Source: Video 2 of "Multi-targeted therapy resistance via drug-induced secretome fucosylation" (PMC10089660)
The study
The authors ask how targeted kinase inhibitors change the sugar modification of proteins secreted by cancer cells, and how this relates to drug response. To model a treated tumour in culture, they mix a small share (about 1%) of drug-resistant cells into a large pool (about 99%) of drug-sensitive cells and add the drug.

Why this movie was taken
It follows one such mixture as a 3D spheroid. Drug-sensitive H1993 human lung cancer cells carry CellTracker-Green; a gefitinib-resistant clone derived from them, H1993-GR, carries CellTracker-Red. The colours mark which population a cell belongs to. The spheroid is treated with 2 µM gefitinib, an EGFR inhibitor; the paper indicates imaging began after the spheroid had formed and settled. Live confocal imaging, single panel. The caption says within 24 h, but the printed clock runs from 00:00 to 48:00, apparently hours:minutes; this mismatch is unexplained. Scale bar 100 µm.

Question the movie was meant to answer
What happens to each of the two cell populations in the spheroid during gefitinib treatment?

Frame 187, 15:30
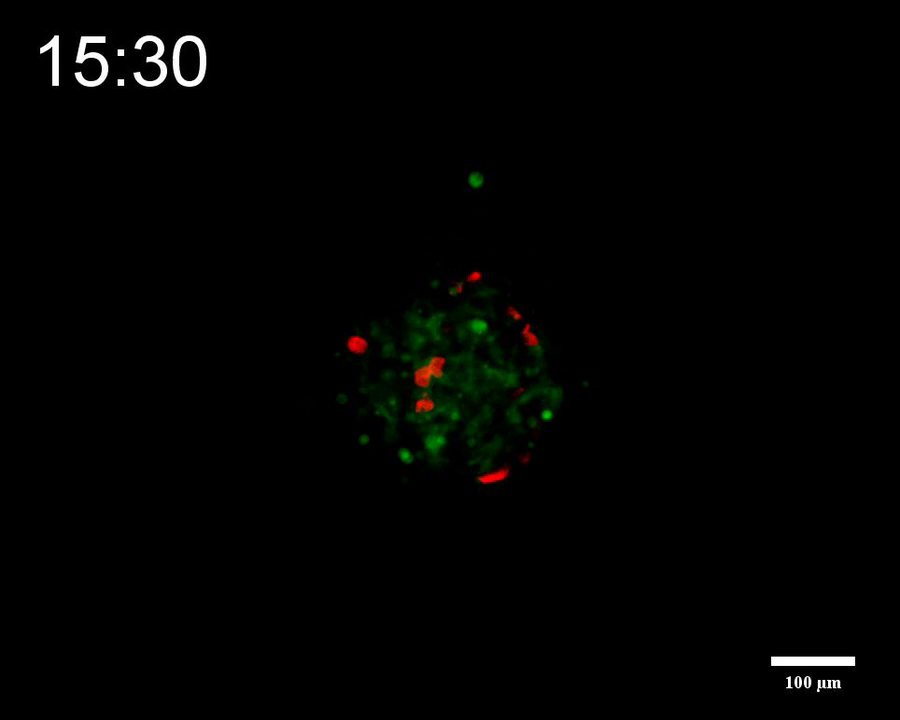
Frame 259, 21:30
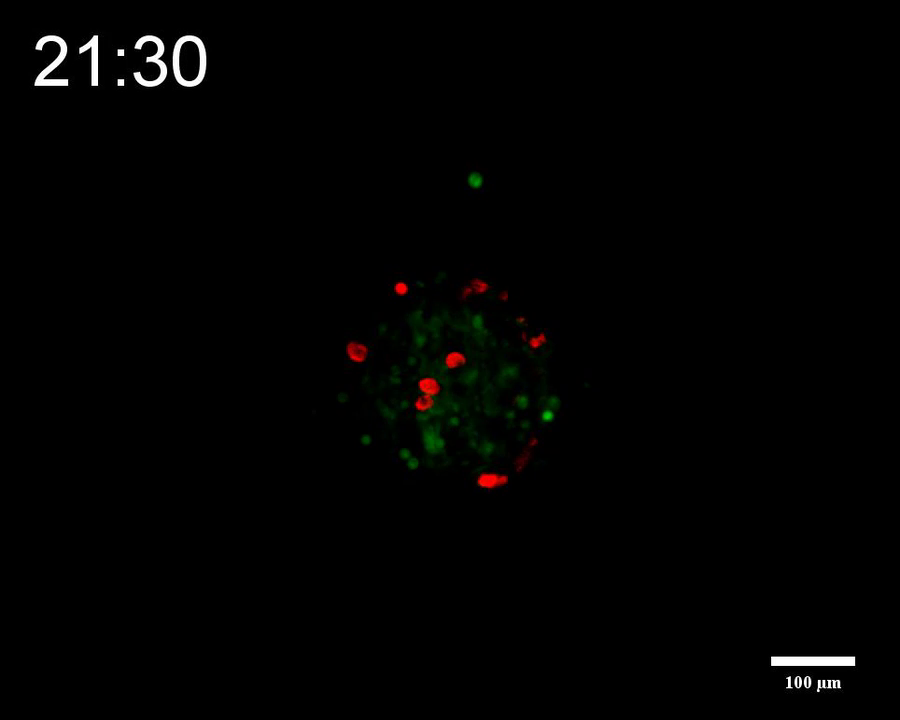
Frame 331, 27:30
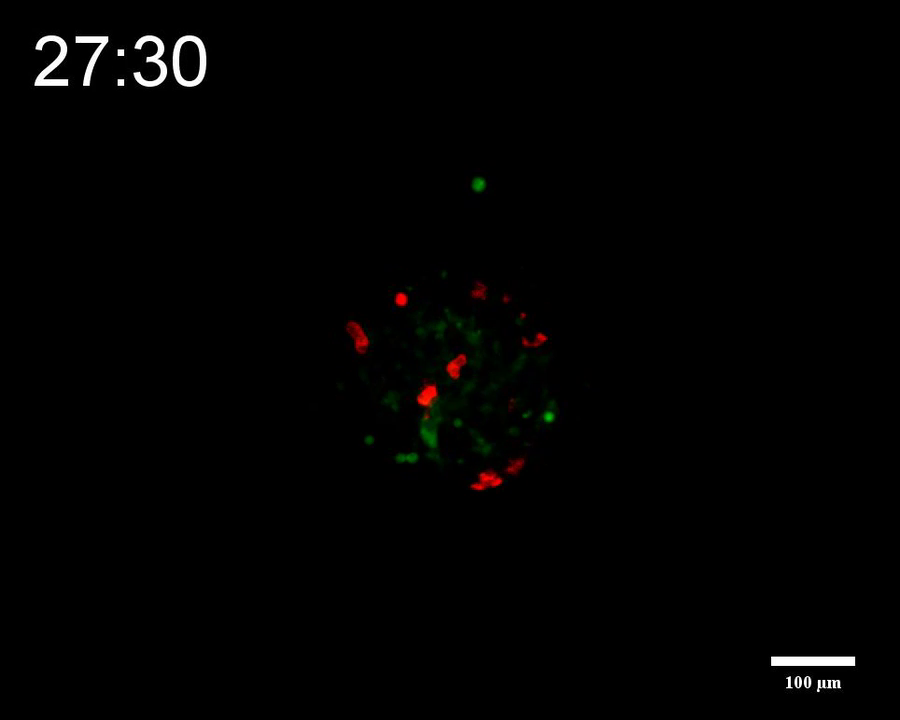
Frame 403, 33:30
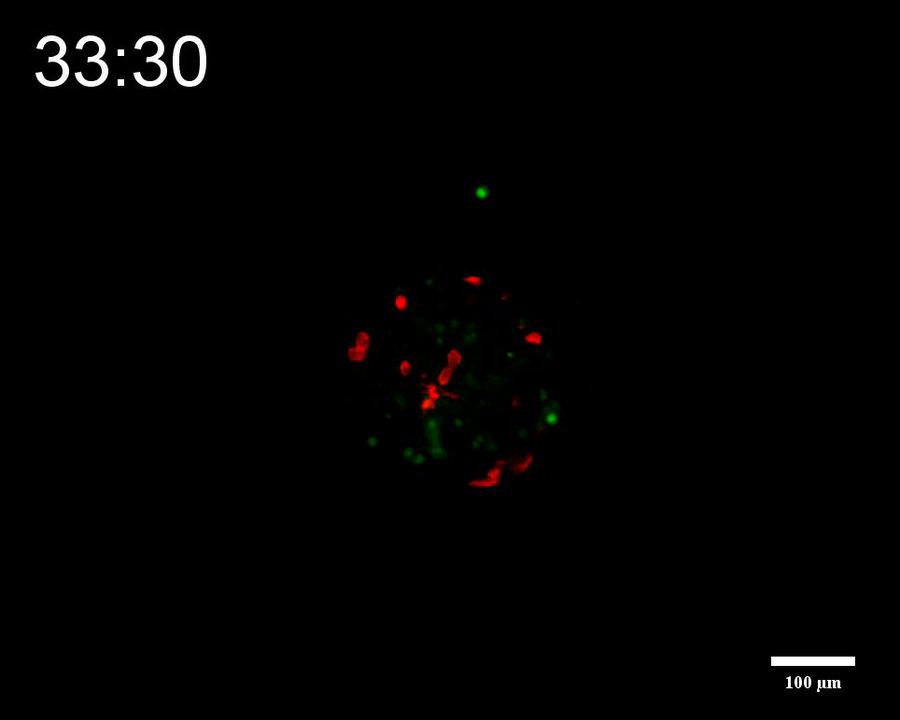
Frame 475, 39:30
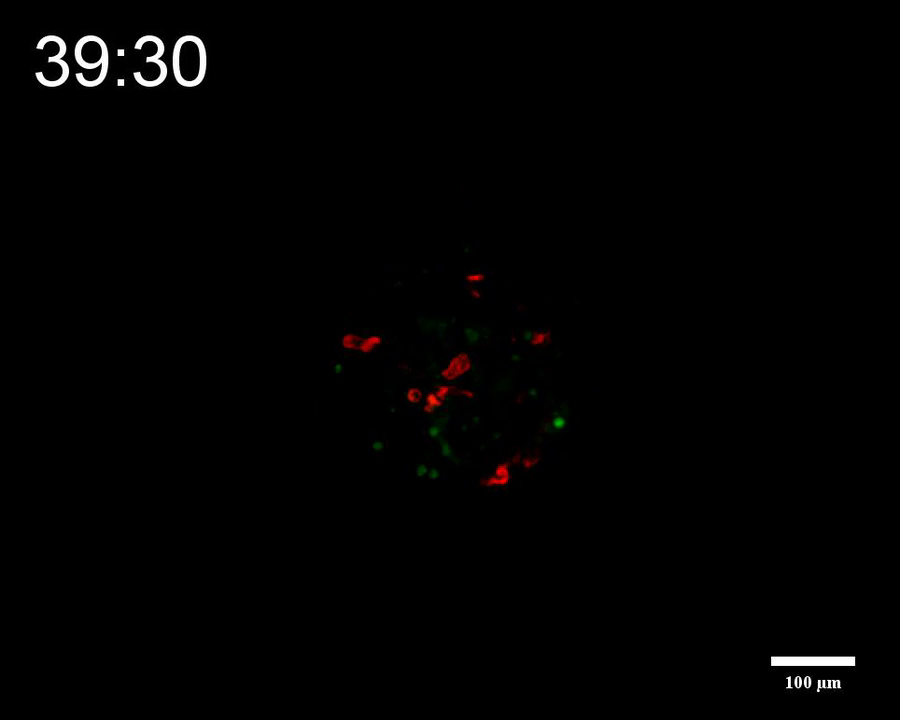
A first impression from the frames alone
A sensitive cell may have divided under gefitinib and left a lasting pair. Frames: a single bright, round sensitive body is present at 12:00 to 15:00. It is dimmer and two-lobed by about 16:00, shows two touching bodies at 17:30, and two close bodies are visible in most later images until about 43:30, changing orientation but not parting. Rounding followed by two dimmer bodies that share the label is what mitosis of a dye-loaded cell would give. Inference: a supposedly drug-sensitive cell may have completed mitosis, perhaps having already committed to the cycle before EGFR was blocked, and both daughters kept dye. Apoptotic splitting, or a second cell entering the section, could look the same.

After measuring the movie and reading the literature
Apparent cell division is two overlapping bodies
What looked like one drug-treated cancer cell dividing is a pair of round bodies that was already two hours earlier and that repeatedly overlaps in the image, so it looks like one bright body and then two dim ones.

What cannot be tested comes first: there is no z-stack, so depth is inferred, and this is one pair in one movie. Summed signal is 16-25% higher in the compact state than in the extended state, and three of seven overlap predictions fall about 30% short. Neither is fully explained.

The first reader saw a single bright, drug-sensitive body become two dimmer, touching bodies at about 16:00 and suggested mitosis under gefitinib. Those images are as described, but the time points around them overturn the reading.

The file has one real image per 30 min. From 05:30 to 10:30, two green maxima are present at 11 of 11 time points, 9-16 px apart, moving together along the spheroid edge; one of these points needs lighter smoothing to resolve the second body. At 11:00 they half-overlap and at 11:30 they are one compact spot, while both former sites empty out and the summed signal stays similar (17-20 thousand before, 15-19 thousand after). The spot then opens at 14:00, closes at 14:30, opens at 16:00 (the reported division), closes at 20:00, opens at 21:00, closes at 45:00, opens at 46:30 and closes at 47:00. A dividing cell does not do this.

Brightness points the same way. Relative to a steady neighbour, the peak is 2.11 in 17 compact time points and 1.19 in 56 extended ones, although the ranges overlap; it falls as the long axis grows (r = -0.90). Adding the two lobes on top of each other predicts peaks from 5% above to about a quarter below those seen, with a similar footprint, whereas taking the brighter lobe gives a far dimmer spot. Light from two bodies stacked in depth is therefore the best account (inference).

One red pair in Video 3 merges and partly reappears in the same way by eye, but it saturates. Video 1 was viewed only in part.

What the bodies are stays open. They are round and fade, and a small third fragment lies beside them at 24:00-26:00, so they may be dying cells; the paper reports rising caspase activity by day 2 in bulk culture. They may also be sisters from an earlier division that the movie does not show.

The paper uses the movie only for population intensity. That overlap confuses split calls is known, and spheroid mitoses have been recorded with chromatin label and rapid z-stacks. The division at 16:00 did not happen (about 95%), and the finding should be dropped.

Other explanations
Mitosis at 15:00-16:00: predicts one body before, two after, no return. For: two similar lobes (fits 5.4 and 7.7 thousand at 16:00). Against: two bodies at 11 of 11 earlier points, two at 14:00, one again at 14:30, 20:00 and 45:00. About 0.02.
Earlier division (before 05:30), leaving attached sisters: not excluded; no frame shows it. About 0.1 as the origin of the pair; compatible with overlap and not the reported event.
Apoptotic fragmentation at 16:00: fails on the same prior pair and reversals. The two bodies may still be dying cells or remnants: a small third fragment lies beside them at 24:00-26:00, and the paper reports caspase activity rising by day 2 in gefitinib-treated H1993 bulk culture. No death reporter in the movie.
Repeated fusion and re-splitting: needs five fusions; no enlarged footprint. <0.01.
Second cell entering the section at 16:00: fails, pair already present. Exchange of bodies between 10:30 and 11:30 (pair leaves, a different body arrives): not fully excluded at 30-min sampling, but the half-overlapped image at 11:00 and similar summed signal speak against it; and the later reversals stand without that link. About 0.03.
One body leaving focus: would not raise the peak. 
Artefacts: repeated frames handled; no green saturation; the steady neighbour rules out global brightness jumps.

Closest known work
PMC4845473 (passages opened) is nearest: overlapping nuclei in time-lapse make cell number hard to assess 'even sometimes by human vision', and tracking splits depends on correct identification in every frame. Same: overlap confuses split calls. Differs: nuclei in small clusters on micropatterns, automated. 
PMC3274476 (passages opened): mitoses in spheroids seen with H2B label and light-sheet stacks every 3 min. Same: live division in spheroids. Differs: chromatin label, depth and speed, all absent here. 
PMC10551030 (search abstract only): partial overlap and mitosis complicate tracking. 
PMC8306990 (search abstract only): drug-tolerant cells under EGFR inhibitors, relevant only had the division been real. 
Left as new: nothing beyond this one instance.

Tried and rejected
My first version said the pair was seen at every time point from 04:30 and that overlap predictions were within 25%. Rechecking narrowed these to 05:30-10:30 with one point needing lighter smoothing, and to a misfit of up to 33%. Thresholded tracking before 11:00 failed because the pair touches the bright spheroid (zeros); local maxima were used instead. Frames 398 and 416 were removed as segmentation errors. Two-Gaussian fits in the compact state put nearly all signal in one component in many frames, so they do not by themselves resolve two bodies there. A thresholded sum shifts with contrast, so signal conservation is only supporting evidence. Video 3 red peaks saturate. A true mitosis to serve as a positive control was not found or searched for systematically.

